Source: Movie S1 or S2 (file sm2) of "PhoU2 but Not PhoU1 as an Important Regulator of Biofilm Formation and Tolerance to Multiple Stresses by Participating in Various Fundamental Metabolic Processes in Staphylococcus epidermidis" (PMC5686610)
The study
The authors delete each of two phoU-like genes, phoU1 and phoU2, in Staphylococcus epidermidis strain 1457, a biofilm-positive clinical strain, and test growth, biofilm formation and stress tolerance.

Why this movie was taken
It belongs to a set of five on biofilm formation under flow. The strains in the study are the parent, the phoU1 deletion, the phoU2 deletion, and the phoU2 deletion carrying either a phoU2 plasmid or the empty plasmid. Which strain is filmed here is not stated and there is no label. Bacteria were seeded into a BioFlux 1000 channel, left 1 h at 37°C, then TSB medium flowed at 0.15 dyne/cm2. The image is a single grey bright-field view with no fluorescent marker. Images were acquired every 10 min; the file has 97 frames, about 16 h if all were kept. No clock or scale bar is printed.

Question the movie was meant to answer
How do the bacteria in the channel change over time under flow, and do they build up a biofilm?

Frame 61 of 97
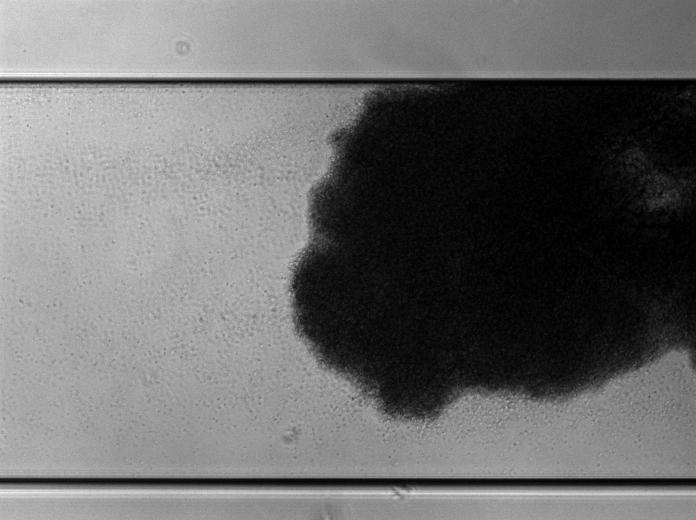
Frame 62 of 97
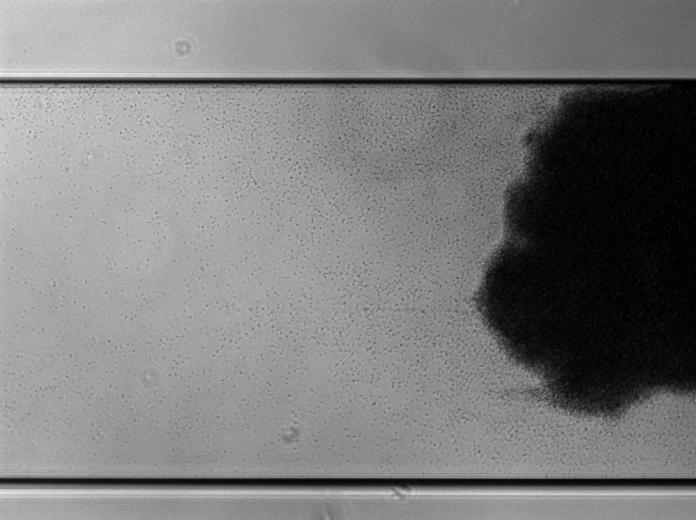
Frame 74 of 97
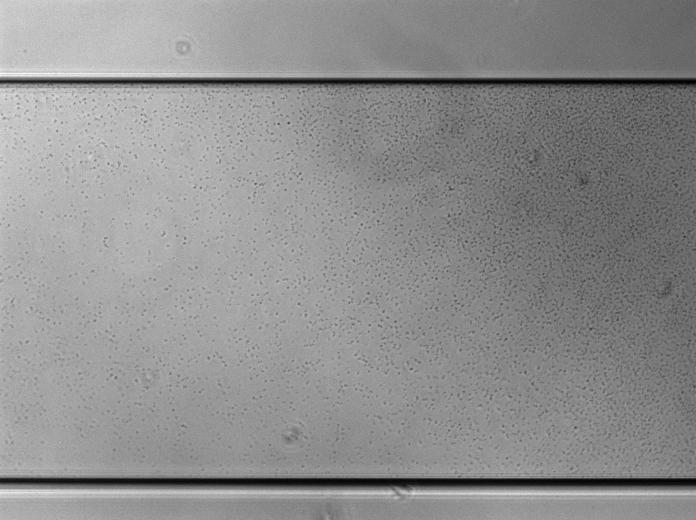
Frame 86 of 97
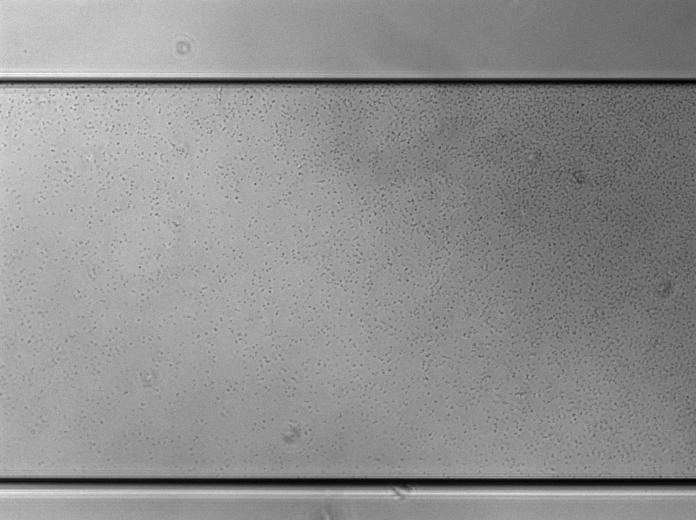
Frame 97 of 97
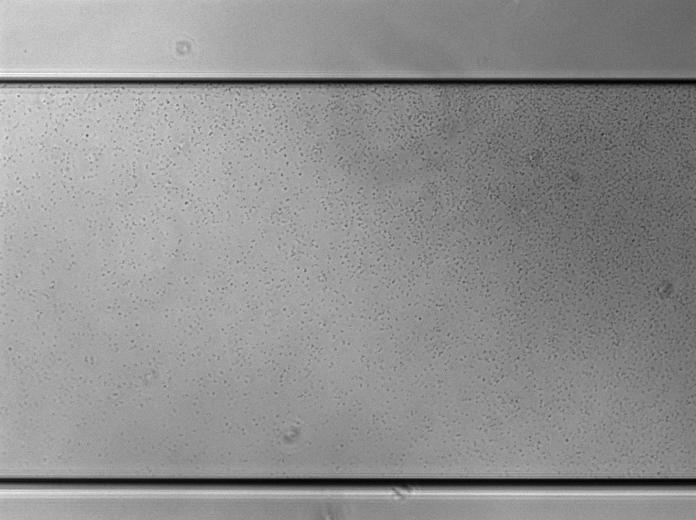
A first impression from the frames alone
After sloughing, abundant cells are present for about 6 h but almost none holds its place. Seen: many single cells are in view, their number is nearly constant and no microcolony starts, yet the earlier notes find that fewer than one in ten keeps its place over ten minutes beyond chance, against about nine in ten after seeding. Inference: this is a population in exchange or jitter, not a resting layer. It could reflect cells without adhesins, cells coated by matrix or surfactant, dead cells, a floor altered by the biofilm, or simply that seeding had an hour without flow. The constant number is informative: a closed population growing in TSB for hours should increase, so either cells are flushed and resupplied at a steady rate or they are not growing.

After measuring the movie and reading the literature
Cells seen after biofilm loss are mostly passers-by
After the biofilm tears away, thousands of single bacteria stay in view for five to six hours but are replaced between pictures, most likely because they are loose cells carried past in the flow, as also seen in one other movie of the set where no biofilm had torn away.

What cannot be shown comes first: no picture pair is closer than about ten minutes, so cells swept past and cells that stick and leave quickly look alike, and the upstream channel is out of view.

The observation holds in this one channel. After the biofilm tears away, the field is full of single cells and few are where they were one picture earlier. Early on about nine in ten hold their place beyond chance; after frame 62 it is about one in ten at every threshold, or up to one in five with a laxer chance estimate. The number rises until about frame 66-70 and then stays near 3,200-3,500. No dark colony appears. Drift, noise and jitter do not explain it.

Three refinements matter. First, some 300-400 spots above control are anchored, with gains and losses in every window. Second, surviving anchored spots do not grow: darkness changes 0.82-fold over 19 frames, against 1.6- to 2-fold after seeding. But the weak biofilm in S3, which never sloughs as a whole in the frames viewed, shows the same late lack of growth (0.90) and early growth (1.5). It is therefore not specific to a vacated floor; spent medium or age are possible and untested. Third, moving cells were sparse before: about 230-340 per field in frames 35-53, about 1,900 in frame 58, as the mass in view broke up.

Exchange is supported. Cells without adhesins, or a floor altered by the biofilm, are not needed. The best comparison is S4: more than a thousand singles come to fill the field and hold place only 4-9% beyond chance, beside growing clusters, with no sloughing. It is one of four other movies, probably another strain. Against generality, S1, the only other sloughing event, leaves a nearly empty floor near the noise limit, so dense passing cells follow one of two events. S3 keeps its sparse cells in place, so the imaging interval alone does not erase attached cells. S5 is out of focus.

The simple account is loose cells, shed or grown upstream, drifting through the focal slab; at this shear such a cell leaves the field in under a minute (established physics). The source is inferred.

The paper plots the fall in covered area (Fig. 6) but the passages read do not discuss it or the loose cells; its supplement has no flow data. Release of single cells from biofilms under flow is known and stated for this species. The finding is real but ordinary.

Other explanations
1. Floor made non-adhesive by the biofilm (matrix or surfactant coat): about 10% as the main cause. For: no microcolony in 35 frames. Against: about 300-400 anchored spots above control, with new ones in every window; S4 cells also fail to hold on a floor not vacated.
2. Cells changed (no adhesins, stationary, dead, or medium spent): about 25% as a contributor, not exclusive of suspension. For: late anchored spots do not darken (0.82-fold; early 1.64-1.98). Against its being a result of total sloughing: S3 shows the same late lack of growth (0.90) without it. Spots lost during the window are excluded, so the growth ratio covers survivors only; no viability marker.
3. Seeding protocol (1 h without flow at seeding, flow later): part of the best explanation; favoured by S4. Not tested with fresh cells of the same strain.
4. Detection or focus artefact: under 5% for the main movie. For S1 late frames it is a real concern: outside detections match inside ones at the standard threshold.
5. Local jitter of tethered cells: under 5% (no displacement bump).

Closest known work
Nearest: PMC3856045 (opened), Pseudomonas biofilms in microfluidic channels continuously yield single planktonic cells into the flow, at rates nearly independent of shear. Same: steady supply of loose cells from attached biomass. Differs: species; effluent counts, not in-field tracking; not after sloughing.
PMC10731284 (opened): states that S. epidermidis biofilms continually seed single planktonic cells. Differs: silicone discs, no perfused channel.
PMC12844980 (opened): S. aureus under flow; growth, exodus and, in some conditions, regrowth with incoming planktonic cells as a source. Differs: coverage only.
PMC6960292 (opened): S. aureus BioFlux exodus, leaving attached cells that form microcolonies; not total sloughing.
PMC4126748 (opened): MRSA streamers releasing parts of the biofilm.
PMC9358717, PMC4244807 (listing only): PSM peptides in dispersal; relevant only to rival 1.
Left as new: only the in-field measure, in one S. epidermidis channel, that cells after sloughing are replaced between frames while a few hundred anchored spots do not grow.

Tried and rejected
Stage drift (at most 1 px). Noise as the spots. Local jitter. Motion streaks (none). Late fixed spots as dust or surviving seeding sites (matches near chance). Neighbour-count growth test (failed its positive control), replaced by integrated darkness (control passed). S1 late counts as a replication (noise level). Best-of-81 shift search inflating S4 place-holding (decoy 0.00-0.02). Strain assignment from Fig. 6 (no secure match). The late left-right and top-bottom count gradient stays unexplained; a tilted focal slab is possible.

